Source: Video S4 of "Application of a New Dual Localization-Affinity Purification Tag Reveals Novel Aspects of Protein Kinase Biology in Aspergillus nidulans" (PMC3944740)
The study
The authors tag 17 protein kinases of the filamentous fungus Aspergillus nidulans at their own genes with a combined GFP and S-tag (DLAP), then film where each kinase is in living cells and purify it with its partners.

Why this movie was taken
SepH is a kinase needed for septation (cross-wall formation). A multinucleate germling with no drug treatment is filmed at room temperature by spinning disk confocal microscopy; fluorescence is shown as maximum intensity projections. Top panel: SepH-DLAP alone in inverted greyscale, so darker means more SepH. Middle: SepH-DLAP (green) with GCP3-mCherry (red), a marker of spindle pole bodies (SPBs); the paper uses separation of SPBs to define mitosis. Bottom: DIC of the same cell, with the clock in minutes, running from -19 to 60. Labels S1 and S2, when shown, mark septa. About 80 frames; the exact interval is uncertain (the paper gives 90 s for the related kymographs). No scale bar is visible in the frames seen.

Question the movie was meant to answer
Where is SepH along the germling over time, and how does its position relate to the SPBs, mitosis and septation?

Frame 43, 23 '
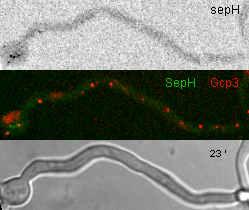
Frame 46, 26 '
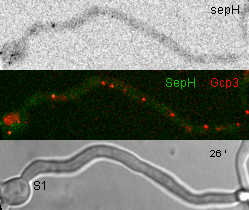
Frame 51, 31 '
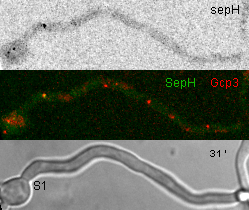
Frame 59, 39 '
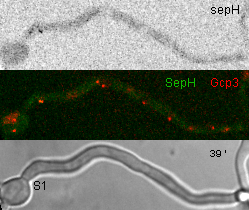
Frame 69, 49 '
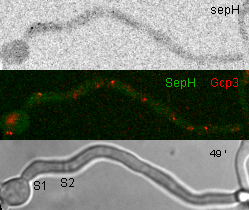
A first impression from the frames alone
Each basal compartment loses SepH docking a similar time after the septum that encloses it appears. The S1 label appears at 26 min and the conidial SPBs lose SepH at 34 min. The S2 label appears at 44 min and the neck SPB, now between S1 and S2, has no convincing SepH from 53 min. The delays are therefore about 8 and 9 min, and each shutdown happens in the compartment just enclosed. My inference is that septum completion, or the loss of exchange it causes, may locally switch off septation-network recruitment, giving a compartment-by-compartment off signal in a shared cytoplasm. The limits are two events in one cell, onset times that depend on when a line becomes visible in DIC, and closure that is never seen. An independent timer for each nucleus would look similar.

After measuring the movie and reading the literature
Septation kinase leaves each segment after its cross-wall
In one fungal cell a cross-wall kinase disappeared from two basal segments in turn, each some minutes after its cross-wall was marked, but the source paper already shows this, its other cells do not fit one fixed delay, and whether the wall causes the loss was not tested.

SepH is the Aspergillus kinase at the head of the septation network. The first reader saw it leave spindle pole bodies (SPBs) in the spore about 8 minutes after septum S1 was labelled, and leave the neck SPB about 9 minutes after S2, and proposed that enclosure by a septum turns docking off. The cause could not be tested: closure is not imaged and septation is never blocked.

The two losses are real, 2 of 2 in one cell. Spore foci above 5.5 SD go from 15 of 18 frames to 0 of 27 at 34 min; those between S1 and S2 go from 19 of 19 to 0 of 8 at 53 min. At SPBs, SepH falls from 19 of 37 detections to 0 of 35 in the spore, and from 27 of 29 to 0 of 7 in the neck. Spore docking was patchy before it ended, and GCP3 dims late, so the spore endpoint is less exact. But between 34 and 52 min GCP3 was found in every frame without SepH, and the neck focus stayed strong for 18 minutes after the spore went dark. Bleaching or focus cannot give that order.

The matching delays are not secure. They depend on label frames. In DIC, S1 changes gradually (half-rise near 22 min, step at 25-26), and S2 is traceable from about 41 and half-developed near 46. Delays of 7 to 12 minutes are all possible.

Other cells are available only as kymographs, read by eye. In Fig. 13B two septa appear together, yet foci last about 5-6 min in one compartment and 7-10 in the next. In Fig. 13C they end within about 3 min of the drawn septa, possibly before S2 shows in DIC. So 0 of 2 cells supports a fixed 8-9 min delay. 13B permits a local signal; 13C counts against loss of exchange through a finished septum. Fig. S4 adds that SepH foci can lie on both sides of an existing septum, though not at the basal SPB.

The source paper already plots this cell's SPB foci with S1 and S2 marked (Fig. 12D), describes the shifting gradient, reports dispersal within minutes of a single septum (n = 9), and links loss to the end of network signalling. Fission yeast also loses Cdc7 once fully septated; Neurospora keeps it at SPBs.

What is left as new is the causal idea, which a timer per nucleus or a base-to-tip wave would mimic. Observation partly confirmed, interpretation not supported, interest low.

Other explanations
Mechanisms under the main description; rough, overlapping likelihoods.
1. Septum completion, or lost exchange, switches docking off locally (about 10%). For: order and place in 1 cell; Fig. 13B's unequal compartments fit a local signal. Against: Fig. 13C loss is close to or possibly before the visible septum; delays differ. Untested: closure marker and constriction block.
2. A per-nucleus timer, or a base-to-tip wave that sets both septum and shutdown (about 50%). For: neck docking becomes strong at 24 min while conidial docking is already variable; no fixed septum-to-loss delay. Against: no direct evidence; nuclei were not followed by lineage.
3. Competition for a limited SepH pool (about 20%). For: the paper's shifting gradient; diffuse signal in the basal segment rises from about 80 to 92-96 after 30 min. Against: the neck focus was as strong before the conidial loss (12.6 SD at 31 min) as after (11.8-12.1 at 43-45), and the second loss has no visible recipient.
4. Artefact. Loss itself under 5%: SPBs visible, neck focus still strong after conidial loss, no repeated frames (consecutive differences 9.0-9.8). The equality of the two delays is likely a product of label timing.

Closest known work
PMC3944740 (opened; source): nearest. Same movie and same sequential loss, plotted. Left as new: only the septum-to-loss delay per compartment, which did not hold up, and the untested enclosure trigger.
PMC2213707 (opened; fission yeast Nuc2p): Cdc7 and Sid1 leave SPBs in fully septated cells and persist in nuc2 mutants. Same off event; differs in uninucleate cells with full separation.
PMC10906493 (opened; fission yeast Etd1): Etd1 maintains Cdc7 at anaphase SPBs; failure to remove Cdc7 deregulates septation. Garcia-Cortes and McCollum 2009, cited there, was not opened and is only a lead.
PMC3804505 and PMC3998894 (both opened; Neurospora): SIN kinases at SPBs constitutively, unlike here.
PMC5951981 (opened; A. nidulans MobA): SPB and septum localisation; no compartment sequence in passages read.
PMC2695795 (A. nidulans SnaD): tried, not available.

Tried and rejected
Loss by bleaching or focus: rejected for the conidium (GCP3 in 19 of 19 frames, 34-52 min); less well excluded after 53 min, when GCP3 dims, though the neck SPB is still found in 7 of 8 frames. A constant 8-9 min delay: 0 of 2 multi-septum cells. DIC onset by template: S2 templates failed. A check's tip control: invalid, label included. Video S3: not a test. Correction to my first draft: the neck focus was not at its maximum after the conidial loss; 12.6 SD at 31 min slightly exceeds 12.1 later.

